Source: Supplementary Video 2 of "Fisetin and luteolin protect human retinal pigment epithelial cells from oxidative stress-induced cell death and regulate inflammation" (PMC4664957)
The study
The authors culture the human retinal pigment epithelial cell line ARPE-19 with or without serum, expose cells to the lipid peroxidation product 4-hydroxynonenal (HNE), and test what two plant polyphenols, fisetin and luteolin, do to cell survival and inflammatory signalling.

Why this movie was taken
It is part of the basic description of how the cells behave after splitting in the two media. Cells were plated at 200,000 cells/ml/well on 12-well plates, here in serum-free medium; a companion movie shows serum-containing medium. No HNE or polyphenol is mentioned for this experiment. Single panel, inverted phase-contrast microscope used in brightfield, 20× magnification, no fluorescent marker. One picture every 10 min between 2 and 13 h after splitting; a clock in hours is printed in the top right corner of the last frame (13h) but not in the first. Many frames of the file are repeats. Scale bar 100 µm.

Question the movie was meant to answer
How do ARPE-19 cells behave on the culture surface during the first hours after plating without serum, and how does this compare with cells plated with serum?

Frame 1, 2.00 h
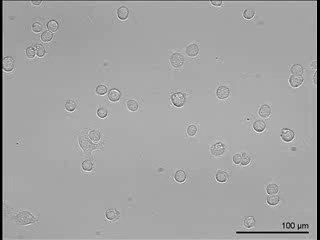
ARPE-19 cells are a line derived from the retinal pigment epithelium, the single cell layer that supports the photoreceptors from a basement membrane. Detachment during splitting costs each cell its anchorage, and cortical actomyosin tension rounds it up. To settle again, a cell must engage its integrins with adhesive protein on the plastic, build focal adhesions, and push out lamellipodia by actin polymerisation until it flattens. Serum normally supplies much of that adhesive coat, chiefly vitronectin and fibronectin, along with growth factors and lipids that stimulate motility. Without it, the cells probably depend on matrix they secrete themselves or carry over. The movie asks how far, and in what manner, they attach, spread and move under that limit.

Two hours after plating, nearly all cells are still in the rounded state: compact, refractile bodies roughly 15–20 µm across with smooth outlines and no clear lamellae. Only a couple have begun to spread, one flattened beside two round neighbours with short extensions, another thin and drawn out to a point, so the surface does permit adhesion. Several cells touch in pairs or small groups, which could reflect incomplete dissociation or contact while settling. One still image cannot show which round cells are already attached, or whether the few granular ones are damaged.

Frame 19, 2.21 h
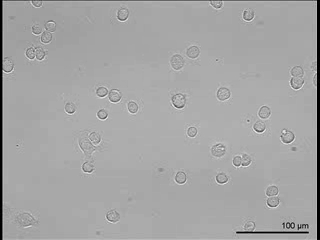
The ARPE-19 cells are still in the lag before spreading. Over about ten minutes, almost every cell stays round and none gains a clear new lamella. Neighbours largely keep their spacing, after allowing for a small shift of the whole field. This fits cells that have settled and perhaps formed weak first contacts, but staying put does not prove integrin attachment, because a round cell in still medium would also stay. The two cells already spread have not visibly extended further, although all cell edges look softer than at 2.00 h, so a very faint lamella could be missed.

The cortex is active in places. On one round cell at the right, a bright body that lay within a notch of the outline at 2.00 h now stands out as a small bulge. This is probably a bleb, in which actomyosin pressure pushes membrane away from a weak patch of cortex, or a refractile vesicle shifting at the surface. Blebbing is common in rounded cells after detachment, but early injury or an adhering fragment is also possible. The granular cell's bright inclusions have rearranged while its outline holds, so its health remains unclear.

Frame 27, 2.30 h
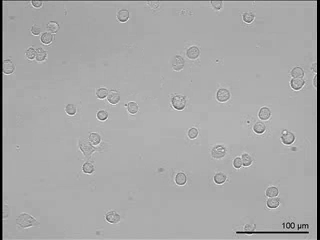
Most ARPE-19 cells remain in the pre-spreading lag, rounded by cortical tension and with no clear new lamella. Both partners of the upper central pair, the round cells above the centre that do not yet touch, keep their size and rims, so neither shows early flattening. The spread cell between its round neighbours has a somewhat more angular outline, as if pulled between a few anchored points, without clearly gaining area.

The surface of a few round cells is still active. A small cell just right of the touching pair left of centre now bears a tiny dark knob on one side that was absent ten minutes earlier. It could be a small bleb, a short process or an attached fragment.

The bulge on the round cell at the right persists. Blebs typically retract within a minute or two, so a stable bulge makes my simple bleb reading less secure. A series of blebs at one weak cortical site, a stalled bleb, a refractile vesicle or an attached fragment would all fit at this sampling rate.

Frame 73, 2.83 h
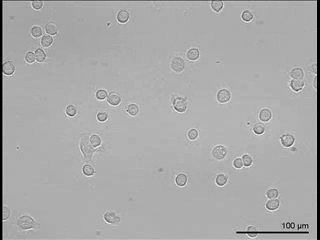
The cell wedged between two round neighbours is now clearly spreading, the first firm sign of active protrusion. It has pushed a broad, thin, curved lamella up beside one neighbour, while its lower end narrows toward the other. Such a sheet probably reflects Arp2/3-driven actin growth held by new integrin adhesions, so some spreading can proceed without serum. Spreading is not one-way: after first lengthening, the pointed cell at the lower left shortens from about 30 to 24 µm and its body looks rounder, suggesting that contractility is partly outpulling its adhesions.

Most other cells stay round after about three hours, though a few have become pointed or lobed. The bulge on the right-hand cell has sunk back into the outline, where a bright spot remains. That fits a bleb drawn back in or a refractile vesicle moving inward, and makes a detached fragment unlikely. The granular cell's bright inclusions have broken into smaller spots within an intact outline, arguing against lysis. The tiny knob on the small cell left of centre persists, so it is not a brief bleb.

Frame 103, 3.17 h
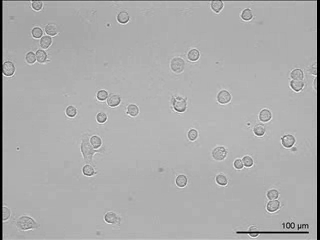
Most ARPE-19 cells remain rounded just past three hours, but a few are now probing with thin protrusions. The right partner of the upper-left touching pair loses its pointed top and, from about 3.0 h, bears fine spikes on its free side that persist. These are probably filopodia, actin bundles that can make early integrin contacts, although retraction fibres left by a shifting edge would look similar. The central cell keeps two horn-like projections, and the lobed cell near the bottom now has a rounder body with a faint thin margin on one side, perhaps a first small lamella.

The wedged cell holds its lamella without clearly gaining area, so its adhesions appear to balance contractile pull. The lower-left cell has drawn out toward its point again, so its earlier rounding was a reversible swing rather than detachment. The granular cell's bright inclusions gather along one edge while its outline stays intact, again showing no lysis.

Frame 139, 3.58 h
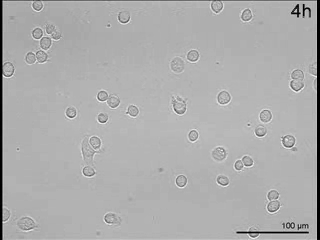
By the printed 4 h clock, which runs ahead of my time labels, one ARPE-19 cell appears to have divided before spreading. The large, pale round cell in the upper-left group becomes irregular and knobbly, then resolves within a frame or two into two smaller bodies lying side by side, which remain. Their size roughly suits two halves of the parent. An actomyosin ring probably pinched it apart, with blebbing at the poles. It may have entered the cycle before splitting, so this does not show that serum-free medium stimulates proliferation. Without visible chromosomes, apoptotic fragmentation remains possible; later spreading of both bodies would favour division.

Elsewhere, spreading is still restrained. The wedged cell keeps its lamella without clear growth, while its lower round neighbour loses a small side projection. The central cell's horned edge becomes a ragged cluster of projections, suggesting persistent local cortical activity, either blebbing or unstable protrusion, without flattening.

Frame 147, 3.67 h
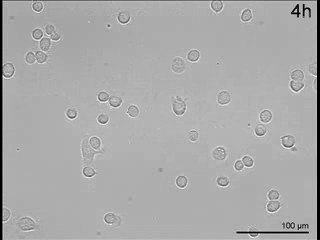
The serum-free ARPE-19 cells remain mostly rounded, but one small oval cell at the centre of the field changes abruptly. Its rim contrast falls by about a third and its interior turns pale, while its outline and size stay the same. The round cell above it also softens slightly, but most others keep or gain sharp edges, so a focus change of the whole field is unlikely. Early flattening should widen the cell or add a thin margin, and neither appears. The cell may have lifted or tilted slightly. A leaky membrane losing cytoplasm would also lower its refractility, but a single picture cannot show that the change lasts.

The lobed cell near the bottom now shows a compact body beside a paler lobe, either a small lamella or a broad bleb. The two presumed daughters remain paired and rounded, which fits division but does not yet exclude fragmentation. The wedged cell holds its lamella, so spreading remains limited to very few cells.

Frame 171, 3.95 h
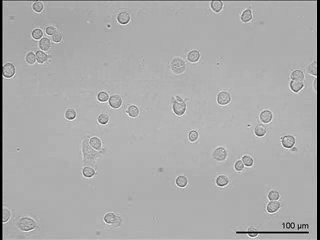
The wedged ARPE-19 cell is flattening further: its body turns paler and thinner, and the concave edge beside its side projection fills in to form a broader sheet. Membrane is probably advancing between anchored points as new adhesions hold it, so spreading without serum continues in this cell. The lower-left cell again draws back toward an oval, from about 28 to 25 µm long, another reversible swing.

The small central cell regains its crisp, dark rim at the same size. This argues against a leaky membrane, and a brief lift or tilt now seems more likely. The granular cell keeps its bright inclusions within an intact outline, so there is still no sign of lysis.

The two presumed daughters now have smoother, rounder outlines and a clearer gap between them. This favours division over fragmentation, although neither has spread. Beside them, the spiky cell gains a small round knob at its free edge, perhaps a bleb. Most other cells stay round.

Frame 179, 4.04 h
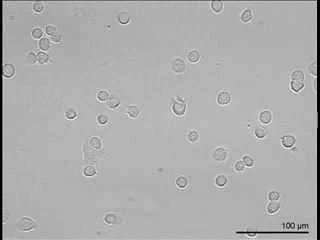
The serum-free ARPE-19 cells remain mostly round and hardly move in this interval. The two members of the loose pair at the right stay about 23 µm apart, centre to centre, with a gap between them, so neither draws closer nor drifts away. Without protrusions on either cell there is nothing visible to bring them together, and their lack of drift fits cells that have settled, though it does not show how firmly they hold.

The wedged cell thins further, and its sheet now reaches more broadly beyond its upper neighbour, so adhesion continues to outcompete contractility there. The lobed cell's pale side extends slightly into a tapered edge, which favours a lamella over a rounded bleb. The right partner of the touching pair left of centre looks broader and less regular, possibly early flattening, though short-lived shape swings elsewhere urge caution.

The spiky cell's knob becomes less distinct, fitting a retracting bleb. The presumed daughters stay side by side and unspread.

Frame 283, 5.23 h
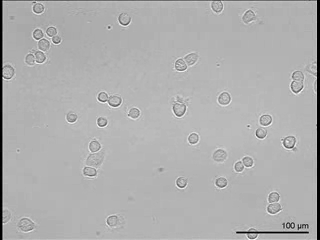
Some ARPE-19 cells now make stable-looking contact and others keep testing the surface, but spreading without serum is still sparse and reversible. In the upper central pair, the right-hand cell elongates, turns paler and comes to abut the left-hand one between about 4.4 and 4.7 h. The left-hand cell then becomes smaller in outline and sharper-rimmed. The right-hand cell is probably flattening, and cadherin contacts might hold the pair, though simple crowding would look the same.

The wedged cell withdraws the sheet beside its upper neighbour early in the interval, gathers between the two round cells and later bulges out on the opposite side. I was therefore too confident that adhesion was winning there: contractility can still strip this edge while protrusion restarts elsewhere.

The lobed cell's pale side has widened into a faint, thin fringe, strengthening the lamella reading. The granular cell's bright inclusions fade from about 4.4 h within an intact outline, consistent with vacuoles moving or emptying. The pointed cell at the upper right broadens and loses its tip, possibly beginning to spread. The right partner of the pair left of centre is a crisp oval again, a false start. The presumed daughters remain small and rounded.

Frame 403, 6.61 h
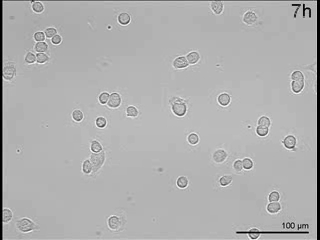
Cell-cell adhesion now seems to shape the serum-free ARPE-19 cells more than spreading does. The loose pair at the right closes its gap from about 5.2 h: the centres move from about 21 to 14 µm apart in 40 minutes, the upper cell travelling most, until the partners press together along a flattened face. The pair above it loses its notch on one side, and in the pair left of centre the larger cell swells in outline and broadens its contact. Cadherin clustering, with reduced cortical tension at the contact, could draw such partners together, though passive crowding of weakly held cells would look similar. The presumed daughters now touch again.

The lower neighbour of the wedged cell becomes triangular, then shifts from its end to its flank, while the wedged cell extends a tapered sheet past it. Contact probably survives as protrusion and contractility rearrange the group.

Spreading advances slightly: the cell at the left edge trades its crisp rim for a pale, irregular margin, and the lobed cell's fringe surrounds more of its body. However, the right-hand cell of the upper central pair shortens again while staying in contact, so I read its flattening too early.

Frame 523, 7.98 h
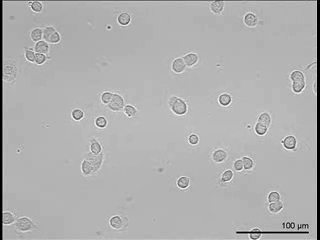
Contacts between serum-free ARPE-19 cells are multiplying, and short displacements now help build them. Left of centre, the larger cell of a touching pair lengthens and broadens over the first 40 minutes, then meets a previously separate small cell, making a chain of three. Near the lower right, an oval cell turns and moves about 6 µm toward a pair, leaving a faint thin edge behind. At the lower left, the edge cell comes up against its pointed neighbour. Weak traction from short protrusions probably brings cells into reach, and cadherins may then retain them, though passive drift remains possible.

In the upper-left group, the two presumed daughters flatten against each other along a straight face from about 7.5 h, and the larger one broadens and turns paler. Intact cells that adhere and begin to spread make apoptotic fragmentation unlikely, so division is now the better reading.

The central cell's ragged projections consolidate into a smaller, smoother cap, so protrusion there did not become spreading. The left-edge cell keeps its pale, flattened form, but the upper-right cell regains a crisp round rim, so its possible spreading was another false start. Isolated cells mostly remain round.

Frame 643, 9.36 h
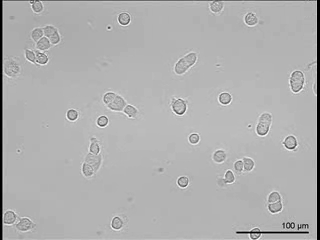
The serum-free ARPE-19 cells are now compacting their existing contacts rather than spreading. The upper central pair and the two pairs at the right lose their waists over about an hour, becoming smooth capsules or ovals, and the pair left of centre tightens similarly. Cadherin adhesion probably lowers cortical tension at the contact, so the remaining tension on the free surfaces draws the partners together. This gradual remodelling argues against mere passive crowding. A dividing line remains visible in most, so there is no sign of fusion.

Contacts can also break. In the upper-left group, the middle cell nestles against the upper three and becomes angular, but detaches from the lower two, perhaps because stronger upper contacts outpull them.

Substrate spreading lags. The lobed cell's fringe shrinks, and the central cell's cap retracts to small projections. The oval cell near the lower right becomes a teardrop with a faint patch behind, suggesting a trailing attachment. An isolated round cell drifts about 7 µm without a visible lamella, so its hold remains weak.

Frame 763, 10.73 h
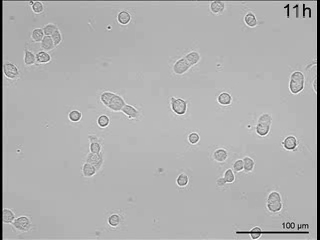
Serum-free ARPE-19 cells can undo even long-lasting spreading. The left-edge cell, pale and flattened for hours, shifts, briefly narrows with a ragged margin at about 10.3 h, then regains a crisp oval rim within half an hour. Its adhesions were probably too few or immature to resist cortical contraction, although rounding for mitosis is possible.

Cell-cell compaction is partly reversible too. The upper central pair first smooths further, then regains a shallow waist from about 10 h, while its contact face stays broad, perhaps because contractility rises against contact adhesion. The lower-right pair instead compacts into an oval, and the pair left of centre stays smooth while its third cell lengthens outward.

Probing continues: one cell of the lower pair in the upper-left group becomes triangular with a thin process toward its upper neighbours, and the central cell's projections gather into one point. The upper neighbour of the wedged cell puts out a thin sheet on its free side from about 9.9 h. The faint patch beside the teardrop cell sharpens into a small rounded body, so a bleb or small cell now seems likelier than the trailing attachment I suggested.

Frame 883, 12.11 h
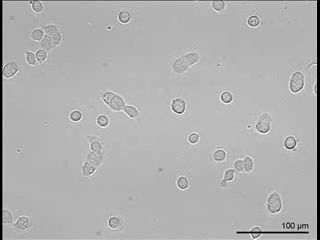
The serum-free ARPE-19 cells keep gaining contacts by reaching rather than by spreading. The teardrop cell near the lower right draws its tip toward the neighbouring pair until the two appear to meet from about 11.4 h, then becomes tapered at both ends. Tension between this new contact and its opposite end would produce that shape. The pale body at its other end shrinks and turns ragged on a narrow neck, so a small intact cell now seems less likely than a bleb, fragment or retracting process.

Compaction stays reversible: the right-hand pair regains its notch as one partner rounds up and the other turns paler. The upper central pair keeps its shallow waist while its left cell turns paler and granular with an irregular margin, perhaps flattening.

Attempts at spreading also diverge. The central cell and the upper-right cell lose their projections and become rounder, so contractility wins there. The left-edge cell becomes angular again, arguing against mitotic rounding. The lobed cell's fringe widens on one side, and the sheet above the wedged group fans out, probably by local actin growth. The lower cell of that group gains a bright inclusion beside its edge, possibly a vacuole.

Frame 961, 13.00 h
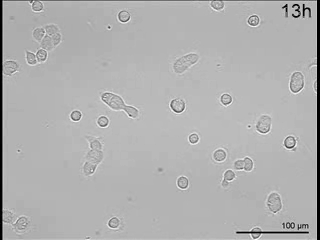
Cell-cell compaction outlasts most substrate spreading as the serum-free ARPE-19 cells reach 13 h. The right-hand pair loses its notch again and becomes a smooth oval, while the upper central pair fills its waist to form a capsule. Cadherin contacts and cortical tension probably drive this shared rounding. The dividing lines fade in several pairs, but overlapping cells could hide them, so this is not evidence of fusion.

The teardrop cell's reach fails: its tip shortens to a hook by about 12.6 h, then the body rounds up clear of the pair. Contractility has probably broken a small, young contact. The pale body at its rear persists as a tapered stalk, making a trailing attachment plausible again.

The round cell just above them puts out a thin fringe at about 12.6–12.7 h, which largely withdraws. Most single cells are still round, so without serum protrusion occurs but is rarely stabilised; the serum movie must show whether serum changes that.

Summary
After splitting, ARPE-19 cells must form integrin adhesions strong enough to hold actin-driven lamellae against cortical actomyosin tension. Without serum to supply adhesive proteins, that balance seems to favour tension. At 2 h nearly every cell was round, with only a couple partly spread. From about 2.8 h a few cells pushed out lamellae or fine projections, but most attempts reversed: the wedged cell repeatedly rebuilt its sheet, and the left-edge cell flattened for hours, then rounded at about 10.3 h. At about 3.4–3.5 h one large round cell became two smaller bodies, probably by division; both persisted, and by about 7.5–8 h they pressed together and the larger one broadened. Times follow my labels; the printed clock runs roughly 0.4 h ahead early on and agrees by 13 h.

From about 5 to 8 h, neighbouring cells increasingly made contact through short displacements and shape changes. Between about 8 and 13 h, several pairs lost their waists and became smooth capsules, though some temporarily reopened. Cadherin adhesion combined with cortical tension is the likely cause, since cadherins lower interfacial tension at new contacts in other systems (PMC3722483), but no molecule was labelled here.

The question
The movie answers the first half fairly clearly: without serum, cells stay mostly round and travel little, protrude intermittently, and gather into compact pairs and small groups instead of spreading into a layer. The 2.00, 3.17 and 4.04 h frames show the rounded state and the few early protrusions; 7.98 h shows contacts building; 13.00 h shows compacted pairs beside round single cells, about 14 of some 40 cells.

The companion serum movie gives a qualitative comparison. Several of its cells are already spiky or flattened by about 3 h, and by 13 h many sit in flat, multi-cell islands with thin skirts: one of about five cells spans roughly 55 µm, against about 38 µm for the serum-free group of four. Serum cultures also keep some round single cells and compact pairs. So serum goes with more and longer-lasting spreading. Its field is clearly more crowded, however, and each condition is one field, so density and serum cannot be fully separated, and brightfield cannot measure how firmly round cells hold.

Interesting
Touching pairs become smooth capsules, clearest at 13.00 h in the upper central and right-hand pairs. I am confident of the shape change but not its mechanism: cadherin compaction is likeliest, with overlap, engulfment or fusion less likely. Membrane and nuclear labels, cadherin staining and calcium removal would separate these.

Some isolated cells narrow. The round cell right of centre loses about 16–18% of its diameter between 3.17 and 13.00 h, most of it by 8 h, and the granular cell narrows by a similar fraction; two small cells left of centre barely change. This could mean stronger rounding, volume loss or early apoptosis; a focus change could contribute, so confidence is low to moderate. Volume imaging with annexin V and caspase reporters would test it.

Several grouped cells, notably in the upper-left and wedged groups, look flatter at 13.00 h than most single cells, and the flattest cells in serum are also in groups. Contact might stabilise adhesion or concentrate secreted matrix, but cells that adhere better might also simply find neighbours. Confidence is moderate for the pattern and low for its cause. Varying plating density, blocking cadherins and coating wells with fibronectin would test it.

